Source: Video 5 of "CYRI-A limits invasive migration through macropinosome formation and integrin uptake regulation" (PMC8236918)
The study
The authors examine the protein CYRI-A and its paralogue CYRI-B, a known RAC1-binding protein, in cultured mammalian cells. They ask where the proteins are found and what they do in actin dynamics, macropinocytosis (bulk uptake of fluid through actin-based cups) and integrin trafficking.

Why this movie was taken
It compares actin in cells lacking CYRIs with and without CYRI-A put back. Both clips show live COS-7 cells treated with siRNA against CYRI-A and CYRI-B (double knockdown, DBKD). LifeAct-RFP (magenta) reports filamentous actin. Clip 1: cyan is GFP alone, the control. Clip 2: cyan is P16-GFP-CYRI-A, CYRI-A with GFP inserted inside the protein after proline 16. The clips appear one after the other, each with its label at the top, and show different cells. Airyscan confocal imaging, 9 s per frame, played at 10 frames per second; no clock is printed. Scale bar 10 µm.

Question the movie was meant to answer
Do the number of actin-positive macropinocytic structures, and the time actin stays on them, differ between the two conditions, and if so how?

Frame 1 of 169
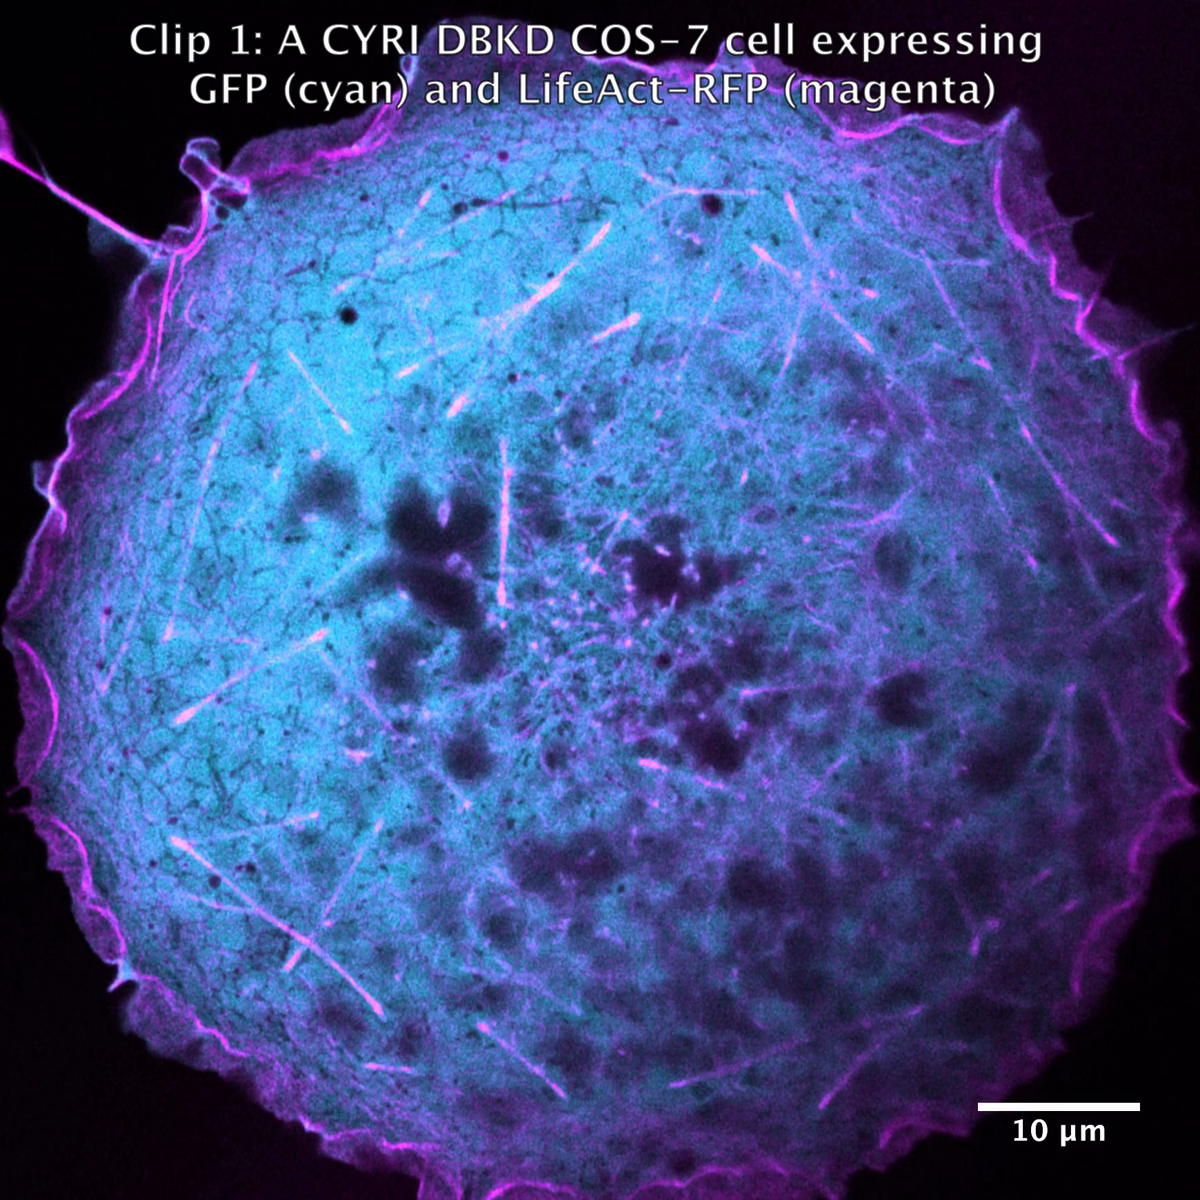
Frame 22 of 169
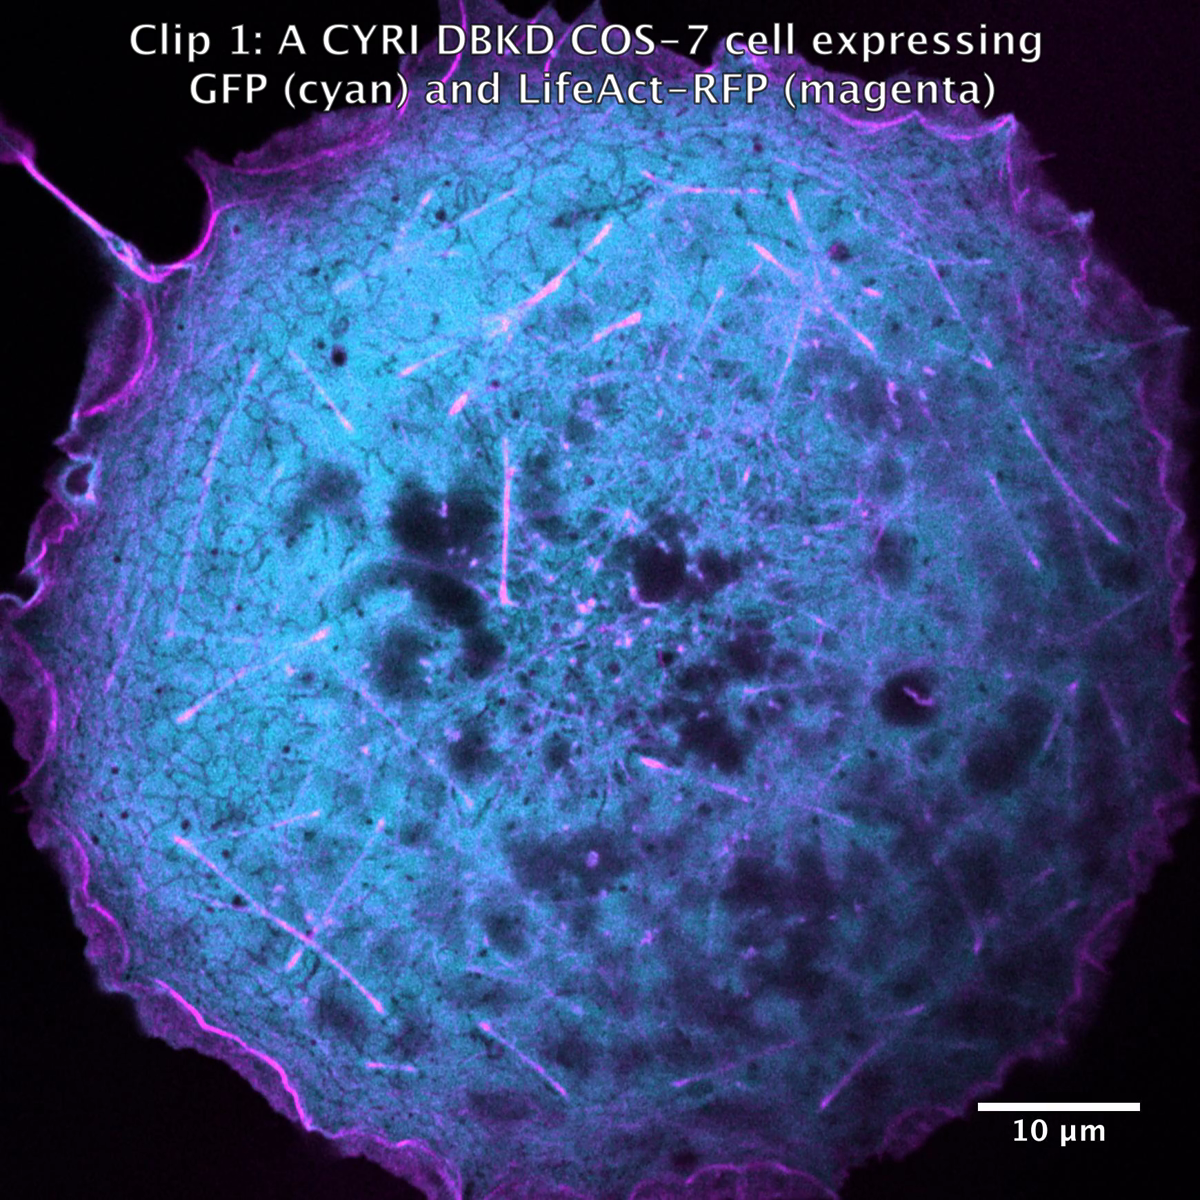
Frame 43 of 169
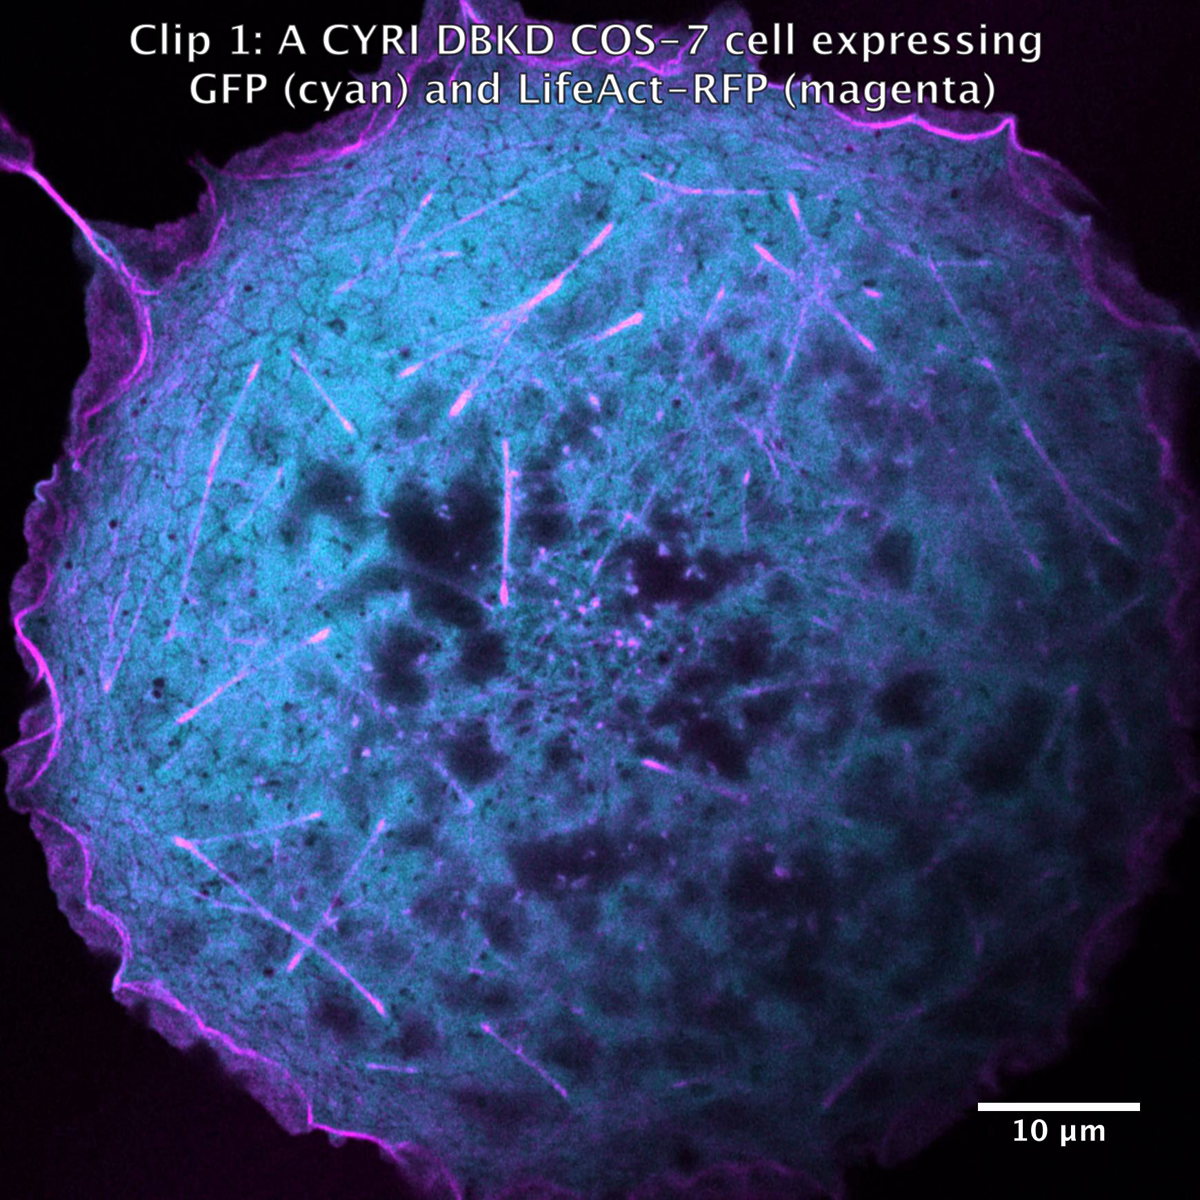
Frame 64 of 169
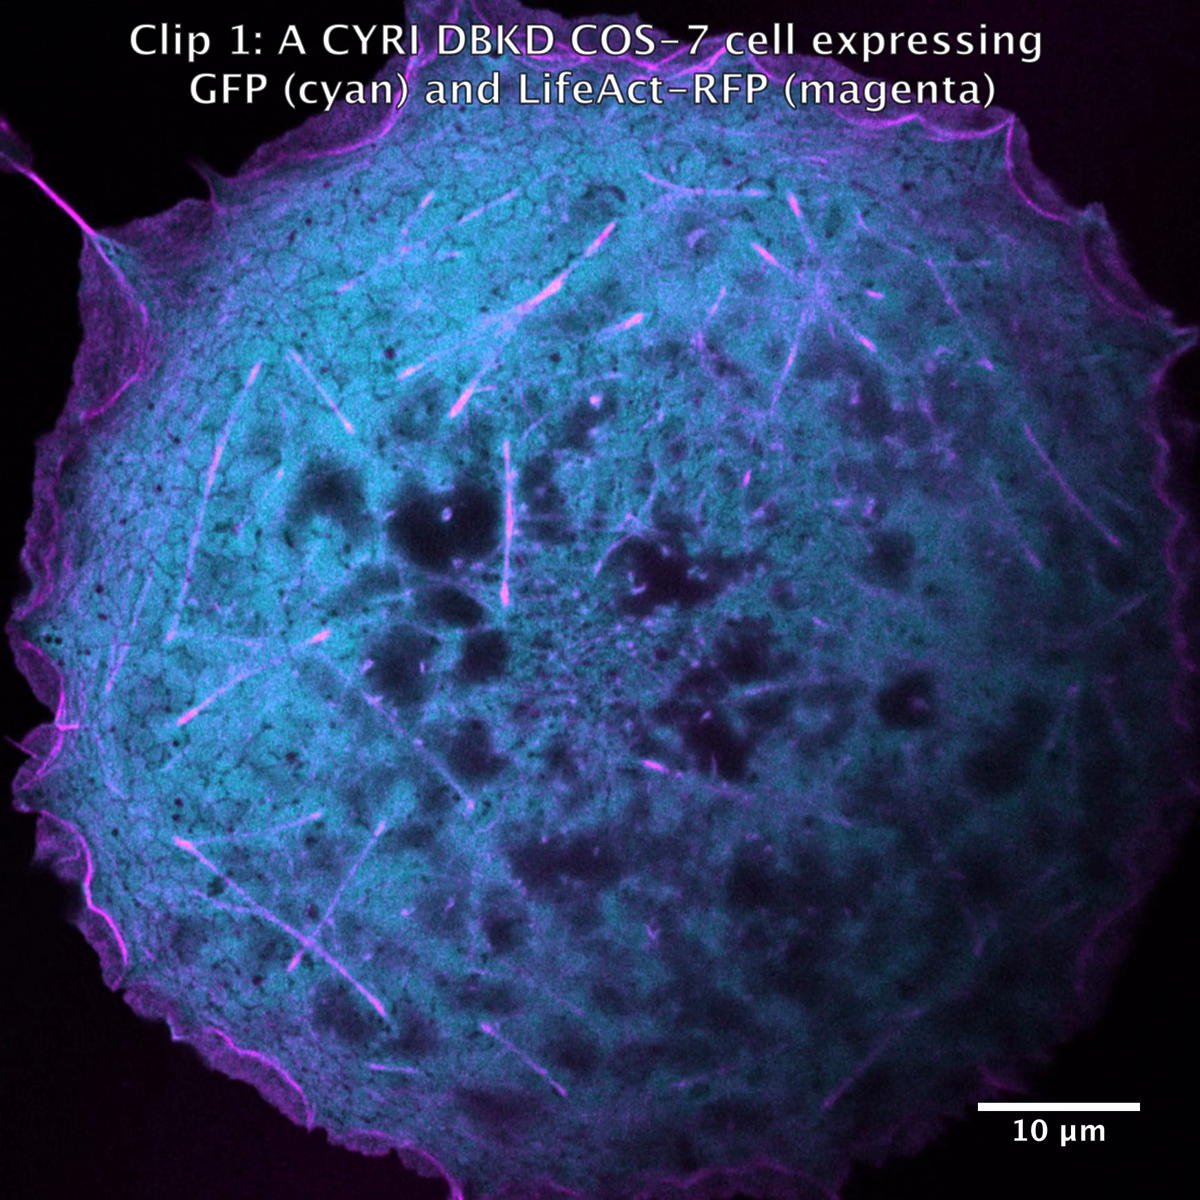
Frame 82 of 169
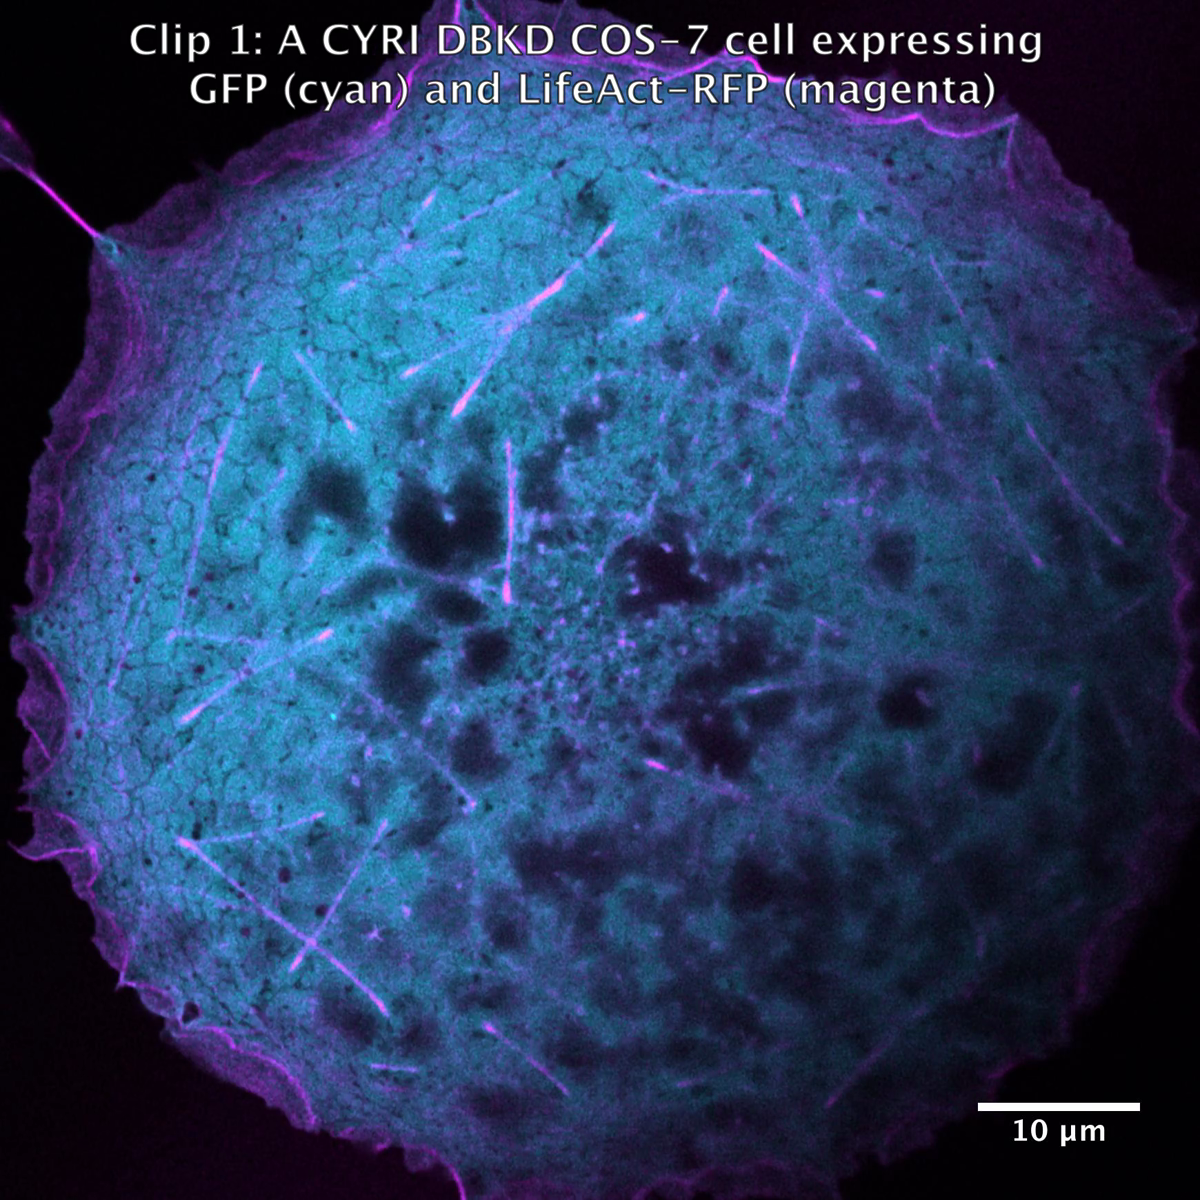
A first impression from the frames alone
Actin folds end differently: collapse in the control, uncoating of persistent vesicles with CYRI-A. Seen: in the control the loops and the best ring disappear without a coated vesicle moving in. In the CYRI-A cell some GFP-poor vesicles outlast their LifeAct coat (frames 96–100 and 110–130). Inference: CYRIs may matter most for whether a cup resolves into a vesicle, with coat lifetime a consequence. There is one cell per condition, and LifeAct bleaches more in the second clip.

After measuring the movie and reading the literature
A few actin-coated vesicles go bare with CYRI-A
In the one cell given CYRI-A back, two actin-coated vesicles clearly lost their coat and stayed visible as bare vesicles, while in the one cell lacking CYRIs the clearest actin ring vanished within one frame; but a bare vesicle also moved in from under another fold of that cell, so the movie does not show that folds end differently.

The reader proposed that actin folds collapse in cells lacking CYRIs but become vesicles that shed actin when CYRI-A is restored. Single events of each kind are present. A difference between conditions is not shown, and the deciding test, blind scoring of every cup in volume with a fluid marker in many cells, cannot be run on one plane and one cell per condition.

In the control, the best ring is closed in GFP by frame 14 and vanishes between frames 22 and 23, leaving no GFP-free hole. A LifeAct-dark spot beside the fold at frames 25-30 leaves room for an out-of-plane remnant. The second fold system goes the other way: a bare vesicle appears at its base at frame 4, outlasts the folds and is followed about 4.4 µm inward. Its origin in the fold is inferred from position. So 1 of 2 followed fold systems left nothing visible in GFP and 1 of 2 had a persisting vesicle; neither produced a coated one.

In the CYRI-A cell, two vesicles clearly lose LifeAct while the lumen persists. Ring-to-surround ratios fall from 2.22 to about 1.0 over frames 88-120 and from 1.78 to 1.04 over frames 128-144. The ratios are local, so uniform bleaching does not explain them. The cited frames are weaker: the ring at 96-100 tilts and returns, and the one followed from 113 ends without an assignable hole. Neither good example shows a CYRI-A flash in view, and both keep actin about 240 s or more, like the paper's CYRI-negative class.

Counts do not settle it. A loose tracker found 6 coat-losing tracks in the control and 28 with CYRI-A, but 5 and 15 when run backwards. Requiring LifeAct all round, 2 of 200 and 10 of 217 tracks were ever ringed; 0 and 4 lost the ring, 0 and 3 gained it. This supports more coated structures in the CYRI-A cell and says nothing firm about fate.

Coated vesicles going bare also appear in Video 4 clip 3, without knockdown. No other LifeAct movie of knockdown cells is listed.

The source paper reports number, actin lifetime and dextran uptake, and proposes that CYRIs help macropinocytosis complete. The 2023 review says CYRI loss prevents cup resolution. The inference is therefore published, and this movie adds illustrations, not a test.

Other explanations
1. CYRIs decide whether a cup resolves, coat lifetime being a consequence (about 20%). For: the source paper's model and the 2023 review say so. Against in this movie: 1 of 2 control folds has a persisting vesicle; the 2 clear uncoating vesicles show no CYRI-A flash in view, and their coats of about 240 s or more resemble the paper's CYRI-negative class (212 s), not its positive class (92 s). An earlier or out-of-plane flash is not excluded.
2. Control cups seal out of plane (about 15%). For: disappearance in one frame; LifeAct-dark spot beside the fold at frames 25-30. Against: no GFP hole there.
3. Bleaching mimics uncoating. Unlikely for the two vesicles: local ratios, and other rings visible late in the clip.
4. Track switching or neighbouring actin mimics uncoating. It accounts for much of the automated count (15 gained vs 28 lost; strict 3 vs 4), but not evidently for the two followed by eye.

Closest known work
Nearest: PMC8236918 (Le 2021, source; opened, passages and Fig. 5). Same cells and same proposal that CYRIs promote completion; it reports number and actin lifetime, not per-cup fate as far as I read.
PMC10212538 (2023 CYRI review; opened, passages): loss of CYRI does not prevent ruffle extension but prevents resolution or engulfment of cups. This is the reader's inference.
PMC8203412 (RAW264 macrophages, Rab10; opened, passages): completion needs RAC1 switched off; some cups close, others collapse into tubules. Same two-fate idea, other cell and protein.
PMC11219039 (CYRI-B 2024; opened, passages): CYRI-B on cups and vesicles with lifetimes; no fate comparison in the passages read.
PMC8355319 and PMC12718634: search abstracts only.
What is left as new: only the two example traces and the control vesicle, not a new result.

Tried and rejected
Ring-ratio tracking: 6 vs 28 lost, 5 vs 15 gained backwards; not usable as a fraction. Stricter all-round ring test: 0 vs 4 lost, 0 vs 3 gained; too few rings and misses vesicle (b). A first detector gave no output. Flash tracking also detected the scale bar and label, so its median is discarded; at the three usable sites shown (of six), no bare vesicle could be confidently assigned after the flash, which speaks against an easy flash-to-vesicle link. One montage panel was wrongly cropped.

